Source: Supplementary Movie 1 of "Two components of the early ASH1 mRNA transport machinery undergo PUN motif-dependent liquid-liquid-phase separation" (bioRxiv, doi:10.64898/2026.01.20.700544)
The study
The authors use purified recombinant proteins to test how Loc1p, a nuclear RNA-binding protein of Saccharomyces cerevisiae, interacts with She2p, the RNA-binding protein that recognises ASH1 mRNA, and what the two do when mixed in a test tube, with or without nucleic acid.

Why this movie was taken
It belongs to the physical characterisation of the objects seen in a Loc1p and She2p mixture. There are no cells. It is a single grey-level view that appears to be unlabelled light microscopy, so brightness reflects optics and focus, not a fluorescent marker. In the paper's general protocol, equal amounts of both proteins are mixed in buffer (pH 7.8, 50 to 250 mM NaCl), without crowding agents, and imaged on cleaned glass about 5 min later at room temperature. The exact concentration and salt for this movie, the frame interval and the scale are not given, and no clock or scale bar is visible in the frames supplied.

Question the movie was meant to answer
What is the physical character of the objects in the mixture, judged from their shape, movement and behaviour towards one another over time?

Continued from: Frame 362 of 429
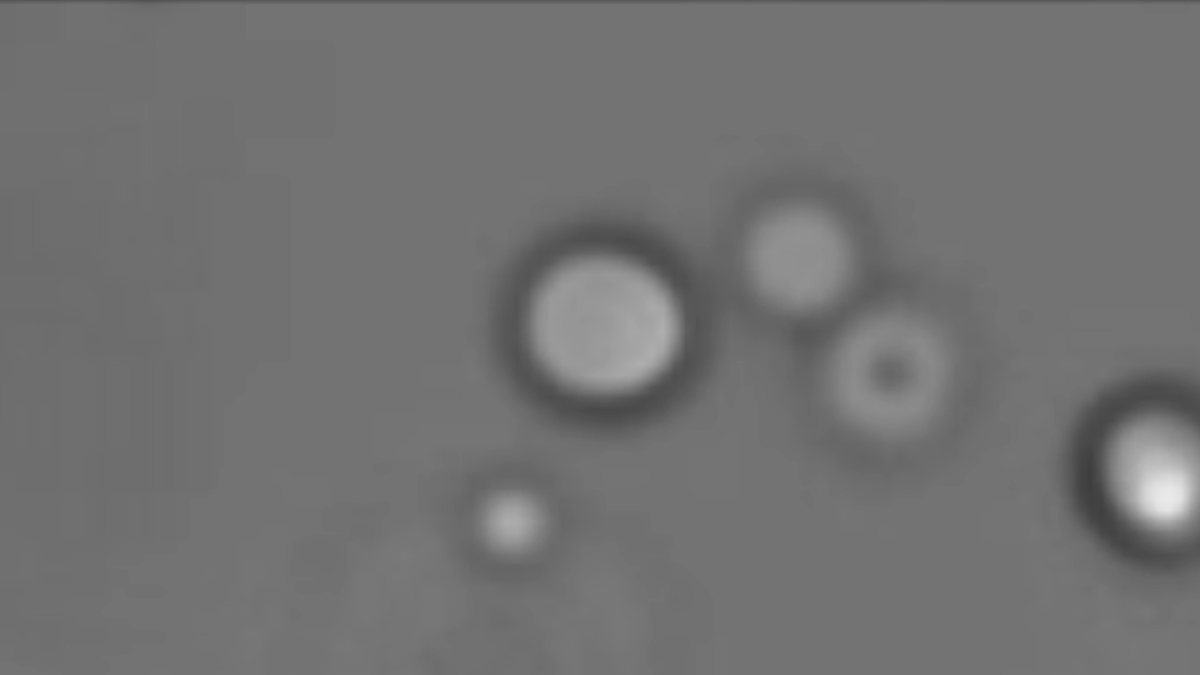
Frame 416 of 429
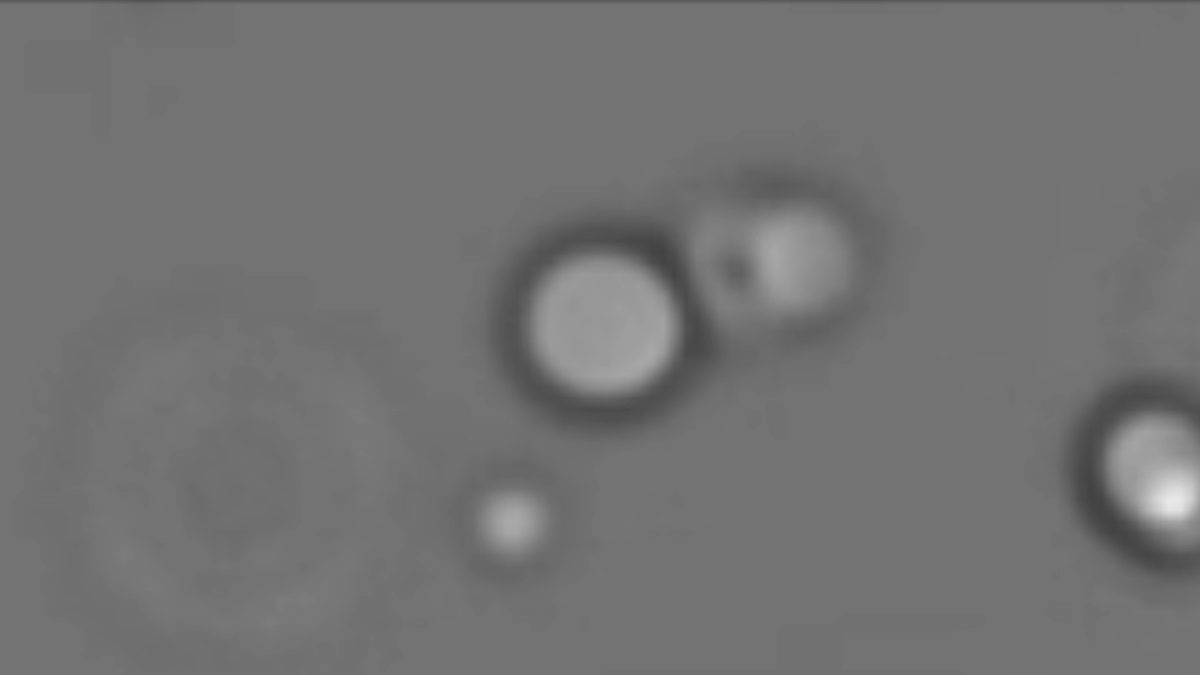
The coalesced condensate has now relaxed to a nearly round body with an even grey interior, so interfacial tension has almost finished reshaping what began as two bodies. The last egg-like bulge on its narrow side draws in gradually, while the blunt side stays put, and its length falls from about 1.14 to 1.08 times its width, compared with 1.02 for the original large drop. I was too cautious at frame 362: the final rounding was slow, not arrested by elasticity or pinning. A set gel should have kept a two-lobed shape, so this favours a viscous liquid, although some elasticity remains possible.

The defocused condensate turns back, comes nearly into focus as its edge overlaps the former upper partner's around frames 367 to 372, then crosses it by about frames 380 to 389 and emerges on the side facing the merged body. Its dark centre reappears and the partner neither moves nor grows, so the two passed without fusing, probably at different heights.

The edge newcomer's bright spot now stays near the far lower side, and the shared outline bulges there. From about frame 367 it no longer slides, so it may have lodged as the first pair did, but optical overlap remains possible. The very defocused body drifts past the fixed smallest one.

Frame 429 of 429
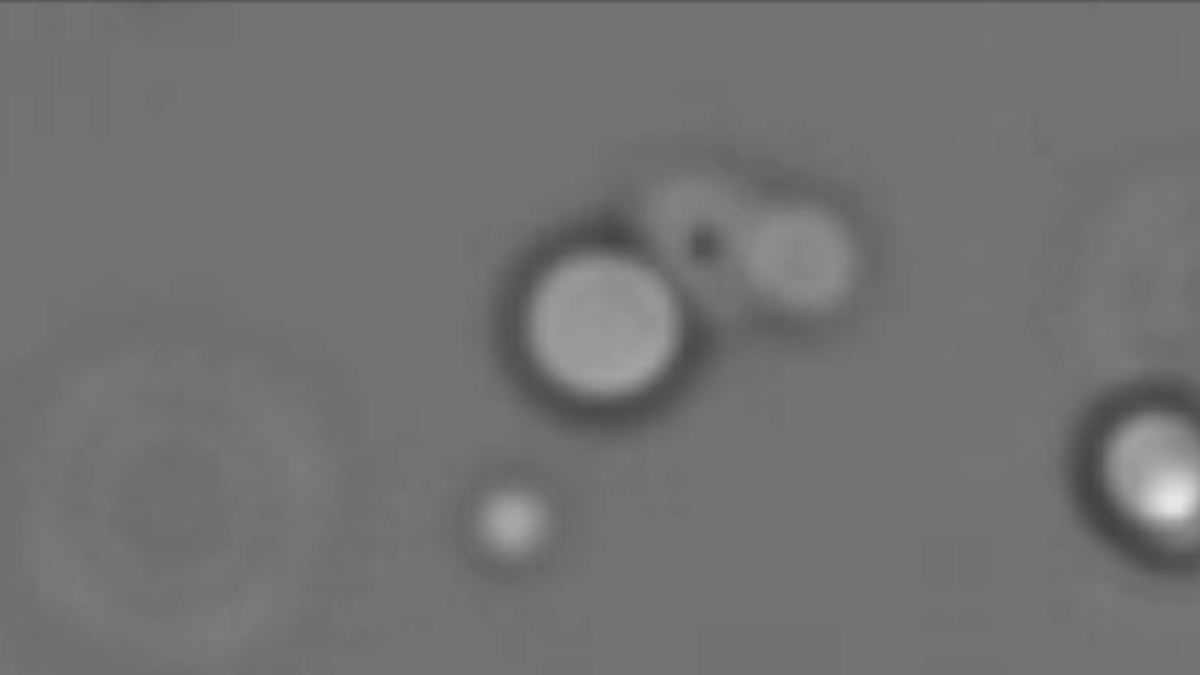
The coalesced condensate is at or very near its resting shape: it stays nearly round and evenly grey while free bodies around it keep moving, as expected once interfacial tension has little excess surface left to remove. Its outline is still about 7 percent longer than wide, and any further rounding is too small to see here, partly because the neighbour's optical rim touches its edge.

The defocused condensate is still diffusing between the merged body and the former upper partner. It first slips slightly toward the lower side of the gap, then reverses by about frame 427 and moves out along the upper side. The partner dims and evens out as the overlap shrinks, yet keeps its position and outline, so that brightness was optical and no bridge formed.

The very defocused body drifts away from the smallest one while another enters from the opposite edge, both moving the same way, which again suggests weak drift. The edge pair's bright spot stays put meanwhile, giving lodging more weight, though fusion is not shown.

Overall, one slow, nearly complete coalescence favours viscous, liquid-like condensates over set gels or rigid aggregates. It does not exclude some elasticity: Loc1p condensates made with RNA also fused slowly and were described as liquid-to-gel-like (PMC11662656). Without a time scale or composition marker, neither viscosity nor each protein's share can be determined.

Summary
This cell-free Loc1p and She2p mixture contains smooth, round bodies, probably protein condensates held together by weak multivalent contacts. Loc1p's basic, disordered chain could bridge She2p tetramers, but no marker shows the composition. From frame 1, some condensates diffuse in the buffer while others stay fixed, probably on the glass. The bright mobile condensate approaches one fixed neighbour, at most touching it around frame 41, and has left it unfused by frame 42. It meets the large condensate at about frame 45, swings a short way around its edge and is held by frame 51. From then on the pair shortens steadily, by about 4 percent at frame 93 and 17 percent at frame 202, while the lobes remain visible. By frame 249 the notches are nearly gone, by frame 297 the outline is almost round, and by frames 416 to 429 the pair is one even body only 7 to 8 percent longer than wide. Interfacial tension acting against a viscous interior explains this sequence. The smallest condensate, and later the one at the field's edge, stop moving, probably caught by the glass. Other condensates arrive and pass, with no other confirmed fusion; the edge pair may have lodged after frame 367. A skip at frame 42, held pictures and blank breaks at frames 254 to 258 and 295 to 296 prevent timing.

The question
The condensates behave as viscous, liquid-like drops that can merge and round up, so the movie answers the question partly. The best evidence is the joined pair: two lobes at frames 51 and 189, an egg shape at 249 (length 1.4 times width), 1.24 at 297, 1.14 at 351 and 1.08 at 416. Rigid spheres or a set gel should have stayed two-lobed. Free diffusion and separate round outlines (frames 1 to 41) fit this but would also fit gelled spheres. This movie shows only one convincing coalescence, but Supplementary Movie 2 of the same study shows another pair pass from contact through two lobes and an egg to a nearly round body, so the behaviour is repeatable. Some elasticity remains possible: Loc1p condensates made with RNA also fused slowly, recovered only 20 to 30 percent after bleaching and were called liquid-to-gel-like (PMC11662656). Without time and length scales, viscosity and surface tension cannot be obtained.

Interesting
1. Shortening begins at or soon after contact and runs on without a plateau, so no long delay before fusion is needed; the slowness lies in the flow itself. I am fairly sure of the steady approach and less sure when the bridge opened, because overlap in height hides it. Other condensates are viscoelastic and their stress relaxation affects fusion time (PMC8514506), so high viscosity and slow elastic relaxation are both candidates. Fusing drops in optical tweezers at different salt concentrations and ages would separate them.

2. The final body is wider than the original large condensate by roughly the amount expected if the two volumes add, while its far edge stays in place. This supports true merging, with the edge perhaps pinned by protein adhering to the glass. Confidence is moderate for volume, because focus alters apparent size, and low for pinning. Confocal stacks on passivated and untreated glass would test both.

3. A grey step inside the pair outlasts most of the notch (frames 249 to 297), which could mean slow protein mixing or simply light refracted by the curved surface. The smallest condensate also loses nearly half its contrast while sitting alone, so brightness changes here cannot be read as mixing. Confidence is low. Fusing drops labelled differently on Loc1p and She2p, plus FRAP of each protein, would show whether they mix at the same rate.

